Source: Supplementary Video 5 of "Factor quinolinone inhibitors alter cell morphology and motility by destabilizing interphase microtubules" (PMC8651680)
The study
The authors treat two telomerase-immortalised, non-cancer human cell lines, fetal hepatocytes (FH-B) and retinal pigment epithelial cells (RPE), with FQI1, a small molecule developed as an inhibitor of the transcription factor LSF, and ask what it does to non-dividing cells, including their microtubules, shape and movement.

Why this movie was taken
It is the vehicle control (0.01% DMSO, no FQI1) for tracking single RPE cells; a companion movie shows FQI1-treated RPE cells. Cells were held around G1/S with 2 mM thymidine overnight, given DMSO for 1 h, then stained for 10 min with NucSpot Live 650, a live-cell nuclear dye (white). Only nuclei are labelled, so cell outlines are not shown; brightness reflects dye uptake. Single panel, fluorescence, 20x objective, one image every 2 min for 2 h (61 frames). Timestamps are hours:minutes; scale bar 50 µm. The asterisk denotes a cell chosen as an example for a figure.

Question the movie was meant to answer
How, and how far, do individual RPE cells move over 2 h without the inhibitor, as judged from their nuclei?

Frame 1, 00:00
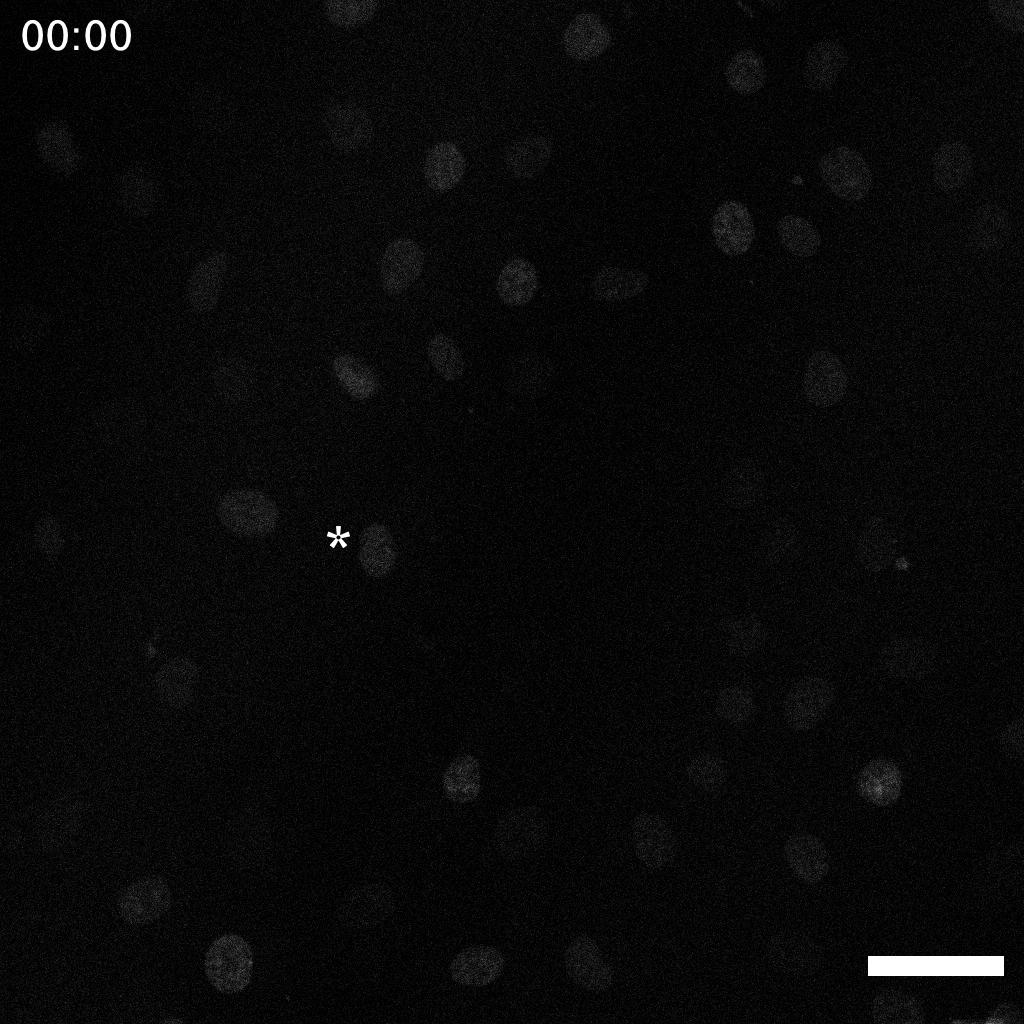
These RPE cells are crawling epithelial cells seen only through their nuclei, whose DNA carries the live dye NucSpot Live 650. In cultured cells generally, actin polymerisation pushes the front edge forward, adhesions grip the substrate, and myosin contraction retracts the rear. Microtubules help keep that polarity, and cytoskeletal links through the nuclear envelope pull the nucleus along. Nuclear position therefore reports cell travel, although a nucleus can also shift or turn inside a stationary cell. Overnight thymidine unbalances the nucleotide pools and stalls DNA synthesis, holding cells around G1/S so that division should add little to the movement. With DMSO alone, the movie sets the baseline motility against which FQI1-treated cells are judged.

The population looks like an interphase culture: nuclei are smooth ovals, roughly 13–20 µm across, with no condensed chromosomes or mitotic figures evident. They are separated and their long axes point in various directions, so no shared alignment is obvious. The asterisked cell's nucleus, slightly waisted, borders a broad nucleus-free area that may be open substrate or covered by unlabelled cytoplasm. Nuclei differ widely in brightness, probably from uneven dye uptake after only 10 min, so brightness should not be read as DNA content. One frame cannot show motion.

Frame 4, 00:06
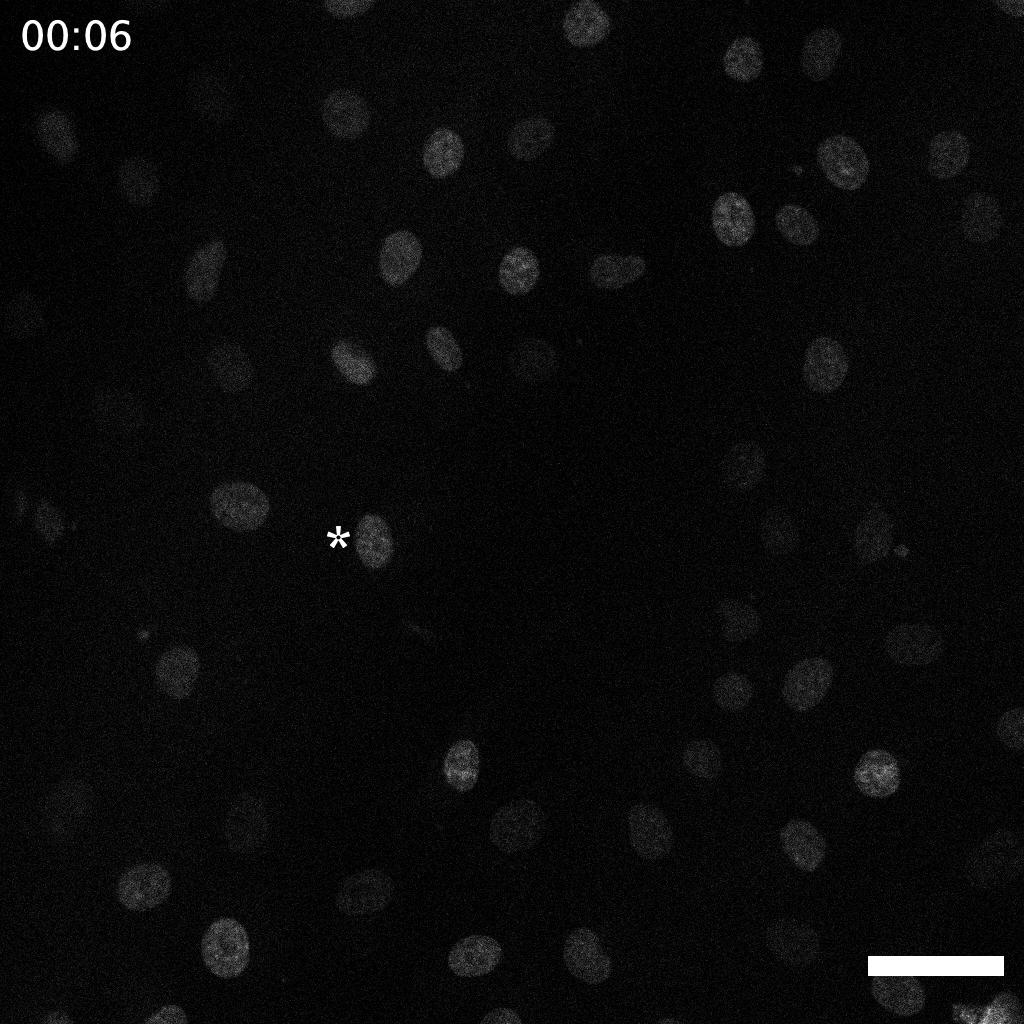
The nuclei are still loading with NucSpot: almost all brighten steadily over these 6 min, and some that were barely detectable now stand out. Dye is probably still entering the cells and binding DNA, though sharper focus could contribute. Mottled chromatin and darker patches, probably nucleoli, now show in the brighter nuclei, as expected in interphase. One body differs: between the asterisked cell and the bright nucleus below it, a very faint, narrow bar about 12 µm long emerges from 00:02–00:04. A metaphase plate seen edge-on would have this form, so one cell may already be in mitosis, but the signal is too weak to be sure.

Actual crawling is small so far. Nearly every nucleus shifts about 4–5 µm in the same direction, so this is mostly stage drift and must be subtracted. Relative to neighbours, most nuclei, including the asterisked one, move only about 1 µm. A few do more: the large nucleus beside the asterisked cell moves roughly 3 µm away from it, perhaps the start of independent travel. The asterisked nucleus now looks a smooth oval, so its earlier waist was probably noise.

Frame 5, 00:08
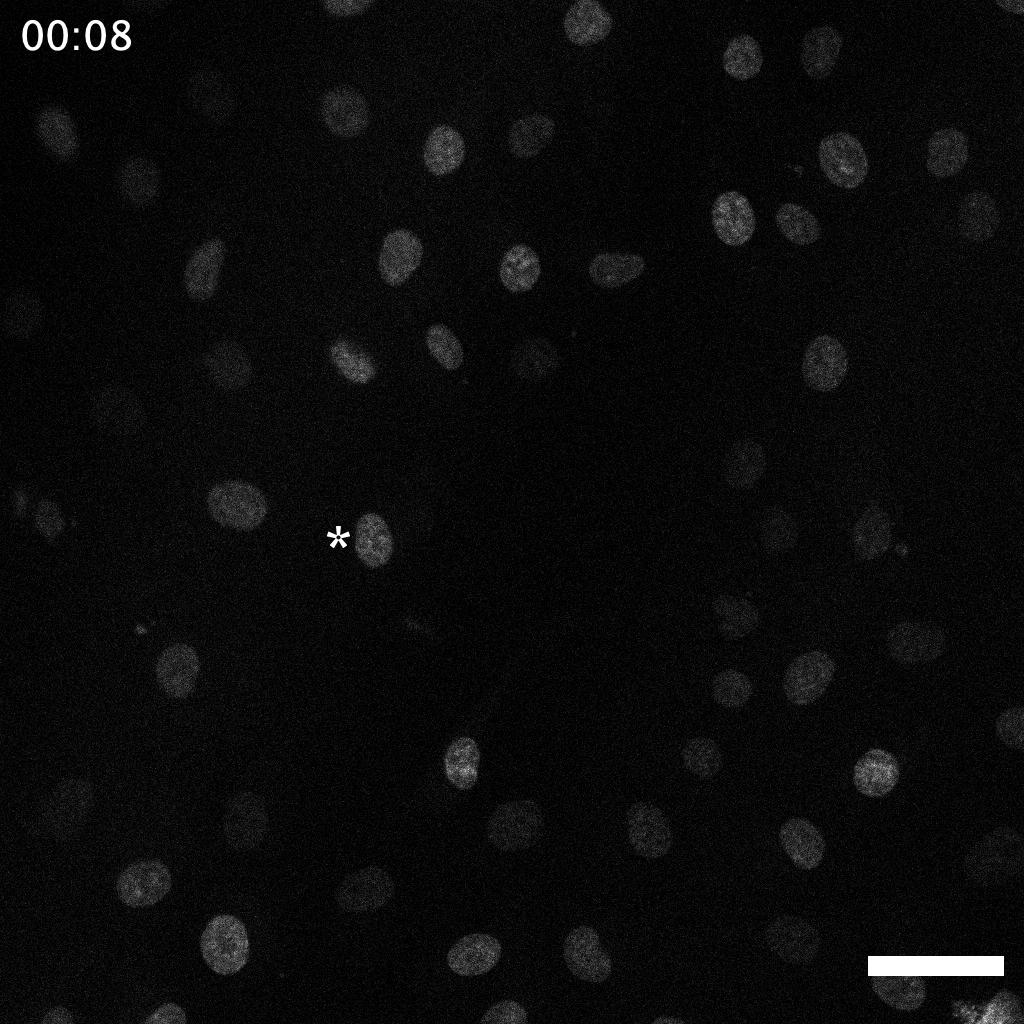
The RPE cells make almost no measurable headway in these 2 min. Nuclear positions shift by only about 1 µm or less, with little change in shape or direction, and the earlier stage drift has largely eased. The asterisked nucleus barely moves. Its large neighbour edges perhaps another micrometre away, in keeping with its earlier shift but still too little to call sustained crawling. Adhesions and the cytoskeleton probably hold most nuclei steady over such short spans, and edges could protrude without showing here.

The faint bar near the asterisked cell persists with the same length and narrow width and gains signal, which fits a metaphase plate better than a chance flicker: its chromosomes would be held at the spindle equator until every kinetochore is attached. The brighter nuclei keep interphase chromatin. From the bright nucleus below the asterisked cell, a very faint streak now runs alongside the nucleus-free area. It may be weakly stained cytoplasm in a tapered process, which would mean that area is partly covered by cells, but a single faint frame cannot show that the process is growing.

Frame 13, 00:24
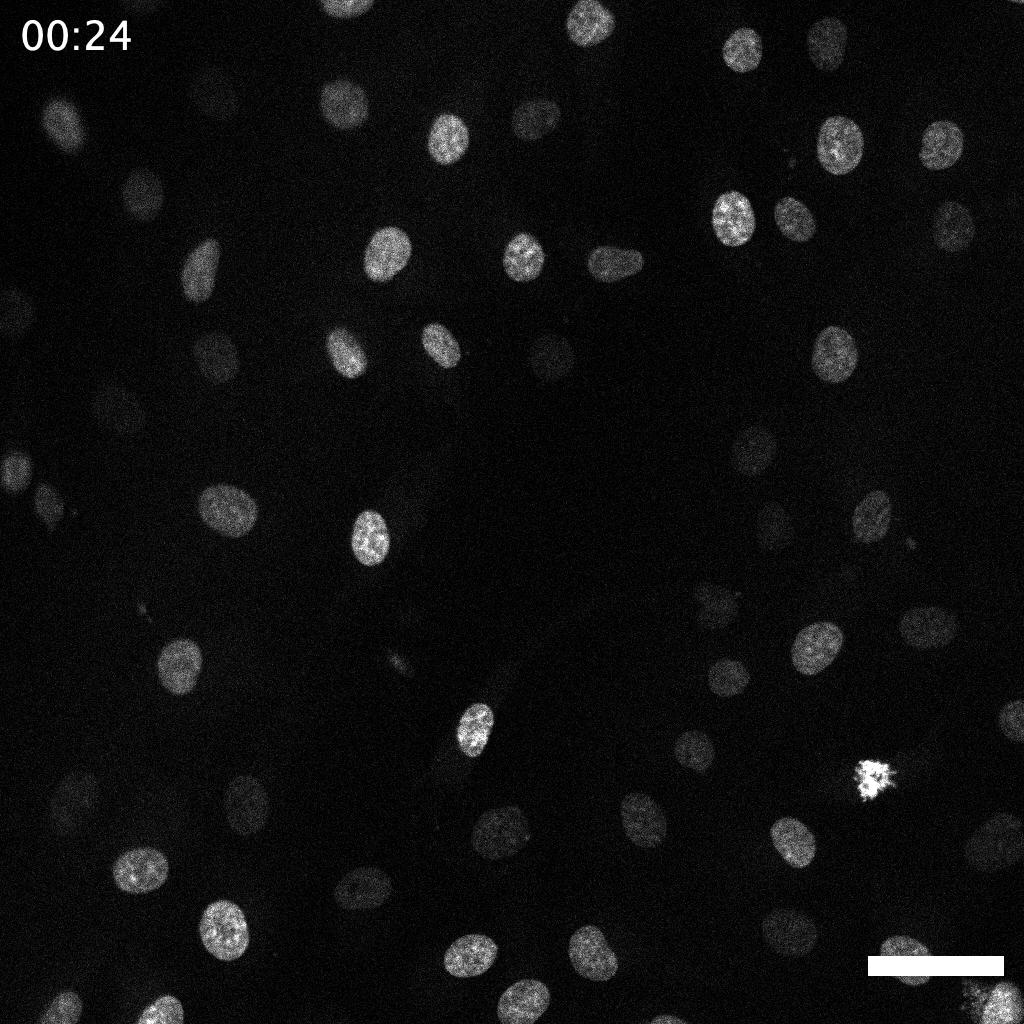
A first cell divides despite the thymidine. The faint bar near the asterisked cell, probably a metaphase plate, holds until 00:12, blurs at 00:14, and by 00:16 is two bodies about 13 µm apart, reaching 16–17 µm by 00:18. That is anaphase: cohesin has probably been cut and spindle microtubules pull the sisters apart. They drift in and out of focus, so the rounded mother probably lay above the focal plane.

At the lower right a second cell enters mitosis. Its chromatin coarsens by 00:14–00:16, loses its smooth outline between 00:18 and 00:22, and by 00:24 is a compact cluster with projecting arms, as in prometaphase, when spindle microtubules capture chromosomes. Shifts of both cells should not count as crawling.

Crawling now stands out from drift and differs between cells. The bright nucleus below the asterisked cell travels roughly 11–12 µm in 16 min and tilts along the faint streak ahead of it. A fainter haze trails behind, so the streak is probably weakly stained cytoplasm of an elongated cell, its nucleus drawn forward by actomyosin and envelope linkages. A few other nuclei move nearly as far, in different directions. The asterisked nucleus stays within about 2 µm, while its large neighbour continues moving away.

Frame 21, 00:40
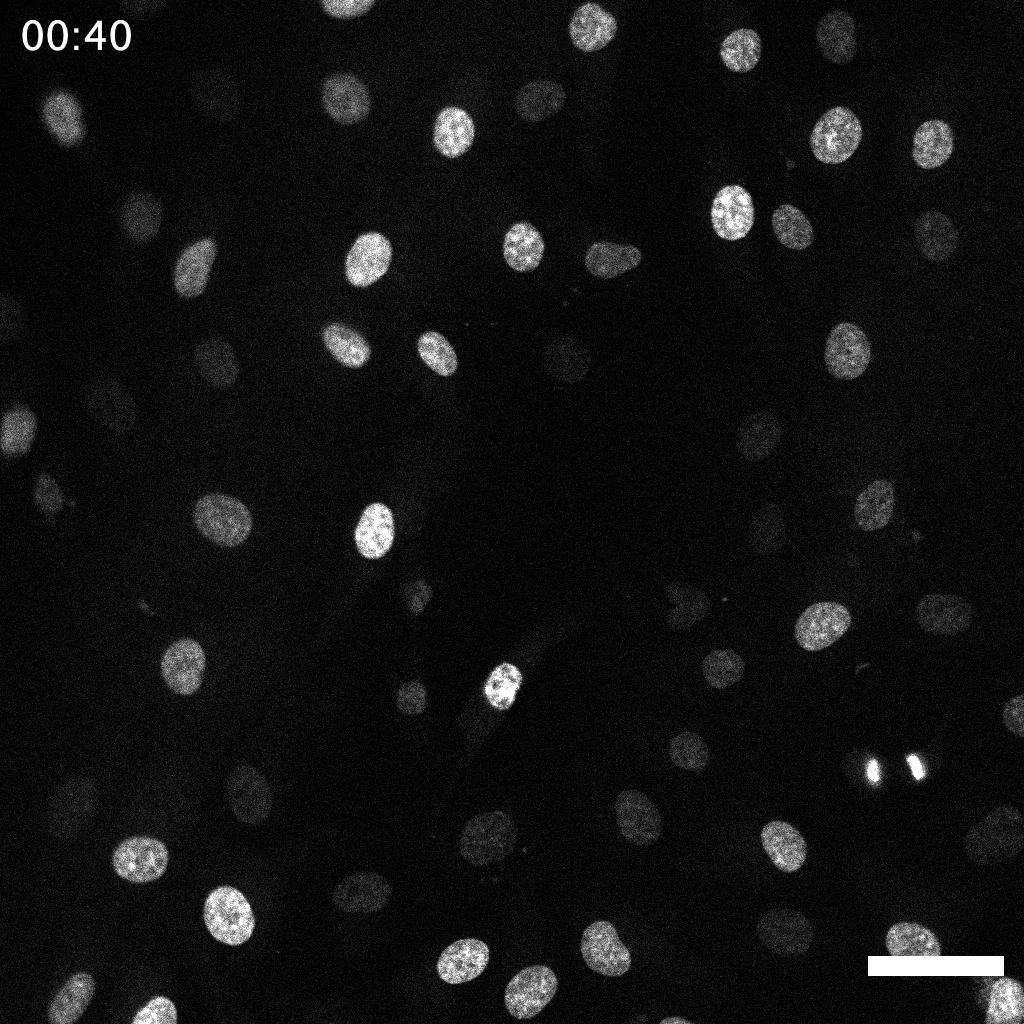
The second dividing RPE cell completes chromosome alignment and enters anaphase. Its prometaphase cluster narrows by 00:26, forms a compact plate by 00:28 and holds it until about 00:34. Two masses stand about 11 µm apart at 00:36, 15 µm at 00:38 and 16 µm at 00:40, so the split is quick and then slows. This is probably the spindle checkpoint waiting for every kinetochore to attach, then cohesin cleavage letting spindle microtubules pull the sisters apart. Cytokinesis cannot be seen with a nuclear dye.

The bright elongated cell speeds up. Its nucleus covers about 19 µm along the streak, against 11–12 µm in the previous 16 min. It also rounds slightly and its chromatin looks coarser, possibly early prophase. The asterisked nucleus shifts only about 3 µm.

Between these two cells, the sisters of the first, faint division swell into round nuclei about 11 µm across and separate from about 17 to 38 µm. They are decondensing while the daughters probably respread and crawl apart, a distance too great for the spindle alone. Return to focus probably adds to their brightening.

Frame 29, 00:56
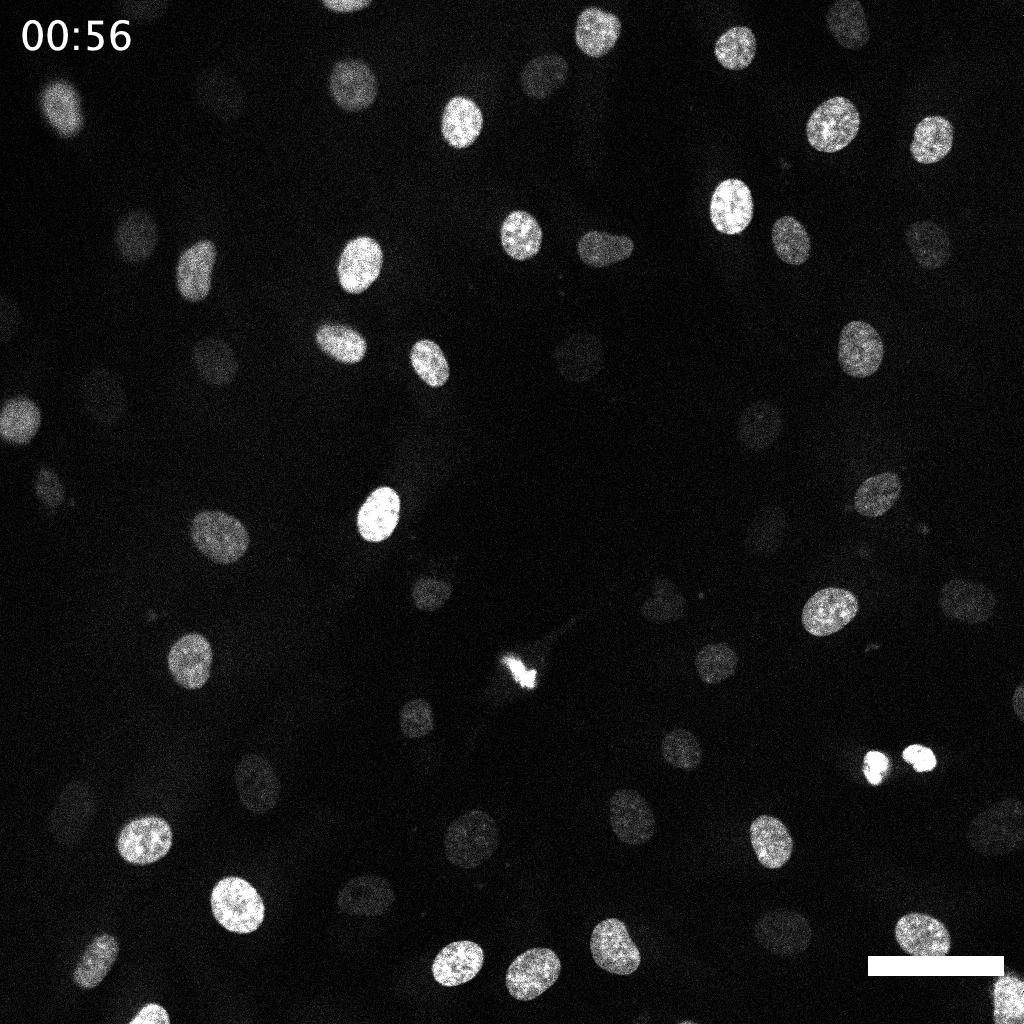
The bright elongated cell stops crawling and enters mitosis. Its chromatin has coarsened by 00:46, loses its smooth outline by 00:48, opens into a ring by 00:50, as in prometaphase, and has collapsed into an uneven plate by 00:54–00:56. The ring probably forms when chromosomes gather around the young spindle before kinetochore attachments align them. The plate lies across the persistent streak, so the spindle probably follows the cell's long axis, and rounding up may be incomplete.

At lower right, the sister masses part further, from about 16 to 20 µm by 00:46, then fall back to about 16–17 µm by 00:54–00:56 while they swell and broaden. Anaphase spindle elongation probably carries them out, and spindle breakdown lets them relax as chromatin decondenses and envelopes reform. The faint daughters keep enlarging and part from about 38 to 47 µm, as expected of respreading cells. This is the third mitosis in view, so the thymidine hold is clearly leaky.

Among interphase cells, the asterisked nucleus shifts about 6 µm, while its large neighbour moves a similar distance the opposite way, so this is not just drift.

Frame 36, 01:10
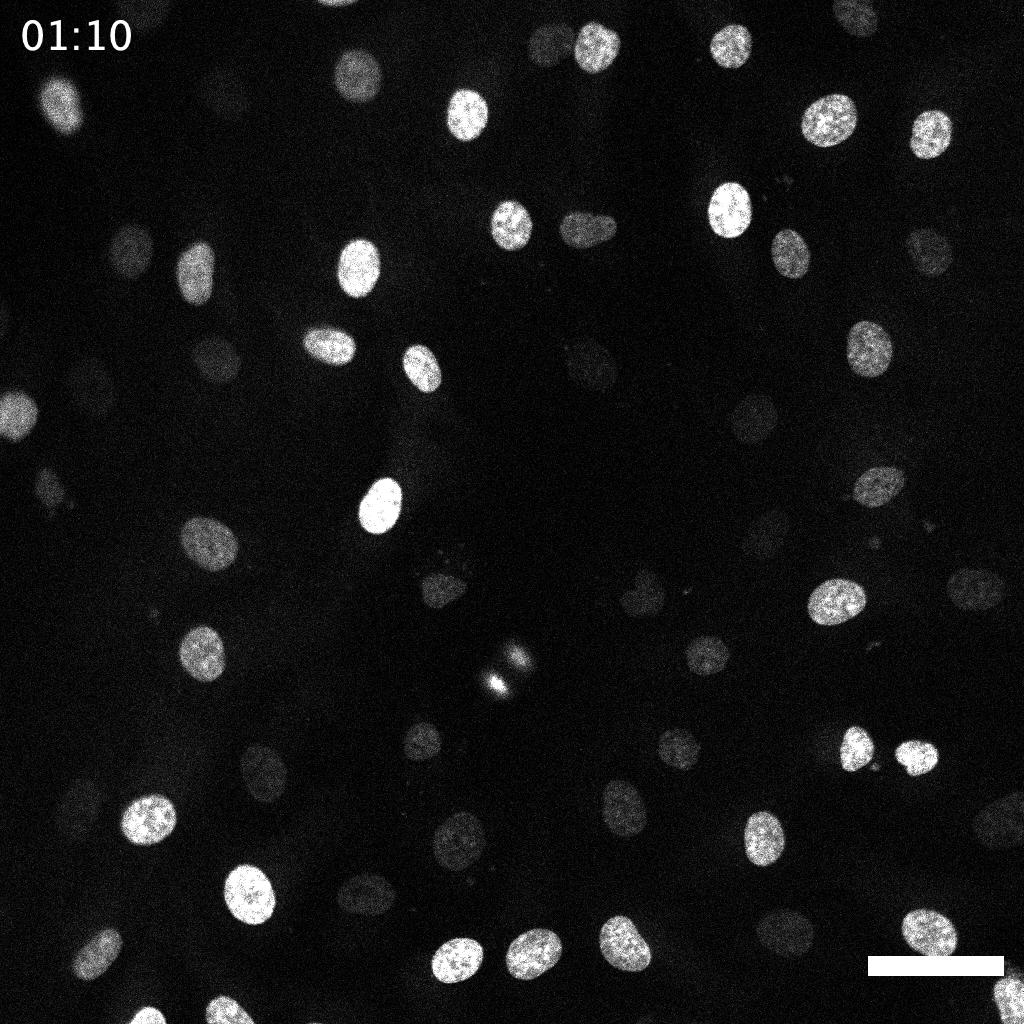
The elongated RPE cell reaches anaphase. Its plate becomes more regular by 00:58–01:00 and holds until 01:06, about 12 min after the first uneven plate, against at least 6 min for the compact plate at lower right, then splits. Two blurred sister masses appear at 01:08 and lie about 13 µm apart by 01:10. Separase has probably cut cohesin once the last kinetochores attached, freeing spindle microtubules to pull the sisters apart. They separate along the earlier streak, supporting a spindle aligned with the cell's former long axis. The streak has faded and the masses look defocused, perhaps because the cell has rounded up, though focus alone could do this.

The earlier sisters at lower right swell and part from about 17 to 22 µm as their chromatin decondenses, and the faint pair parts from about 47 to 56 µm, probably as daughters respread and crawl away.

Interphase motility stays uneven: many nuclei move only 2–5 µm, while one near the upper edge covers about 11 µm. The shift common to all nuclei is only about 1 µm, so drift is minor.

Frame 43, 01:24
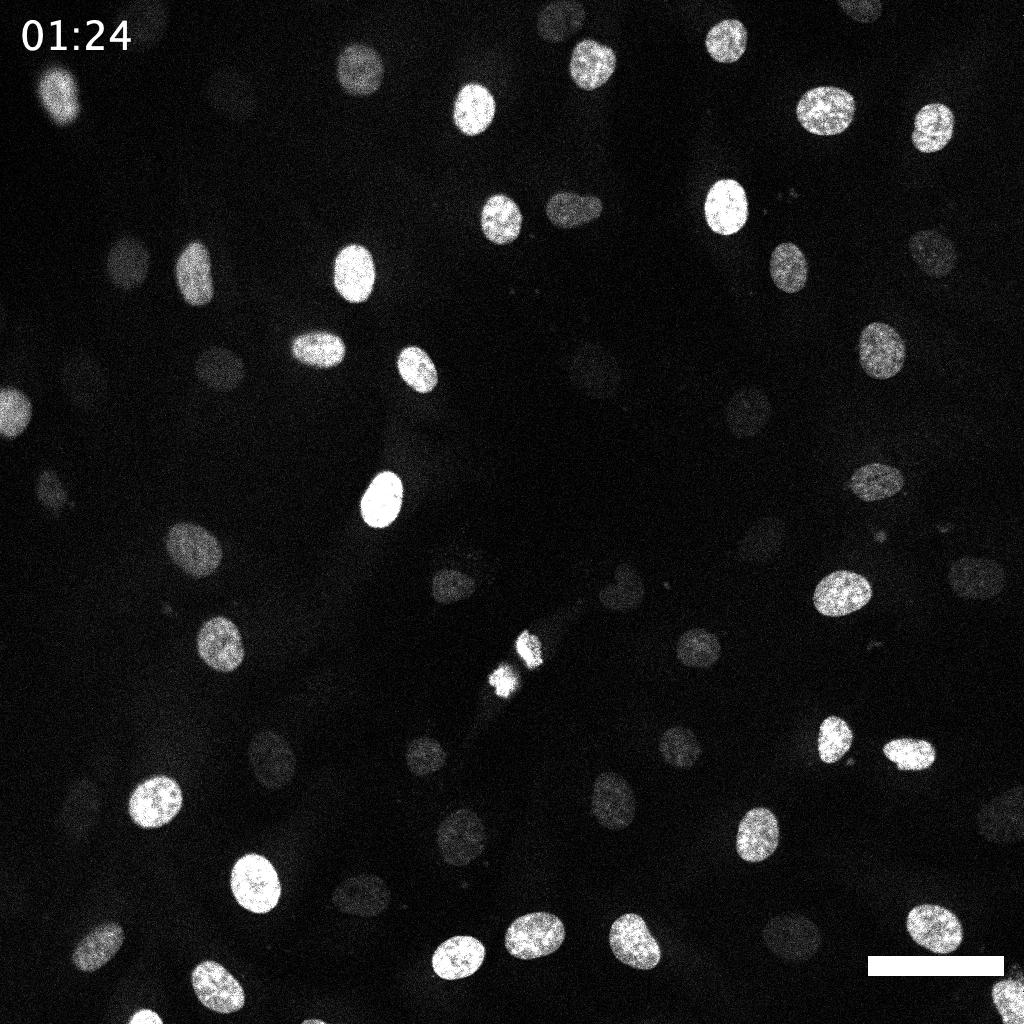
The second dividing RPE cell moves from anaphase into probable telophase. Its sister masses part from about 13 to 17 µm by 01:16, as the anaphase spindle presumably elongates, then come back to about 14–15 µm by 01:24, perhaps as spindle tension is released. One sister sharpens before the other, so they lay at different heights and tilt could also shorten the apparent gap. Both become broader and lobed, as expected when chromatin begins to loosen and envelopes reform.

Faint tapered processes reappear from 01:16–01:20, pointing away from each sister. With the sharper focus, this supports the cell having rounded up and now flattening again. The daughters probably respread along retained extensions, although cytokinesis remains invisible.

The lower-right sisters smooth and part from about 22 to 28 µm, and the faint pair from about 56 to 64 µm, likely daughters migrating apart. Several interphase nuclei cover 6–10 µm, with some neighbours going opposite ways, so these undivided cells crawl independently while others hardly travel.

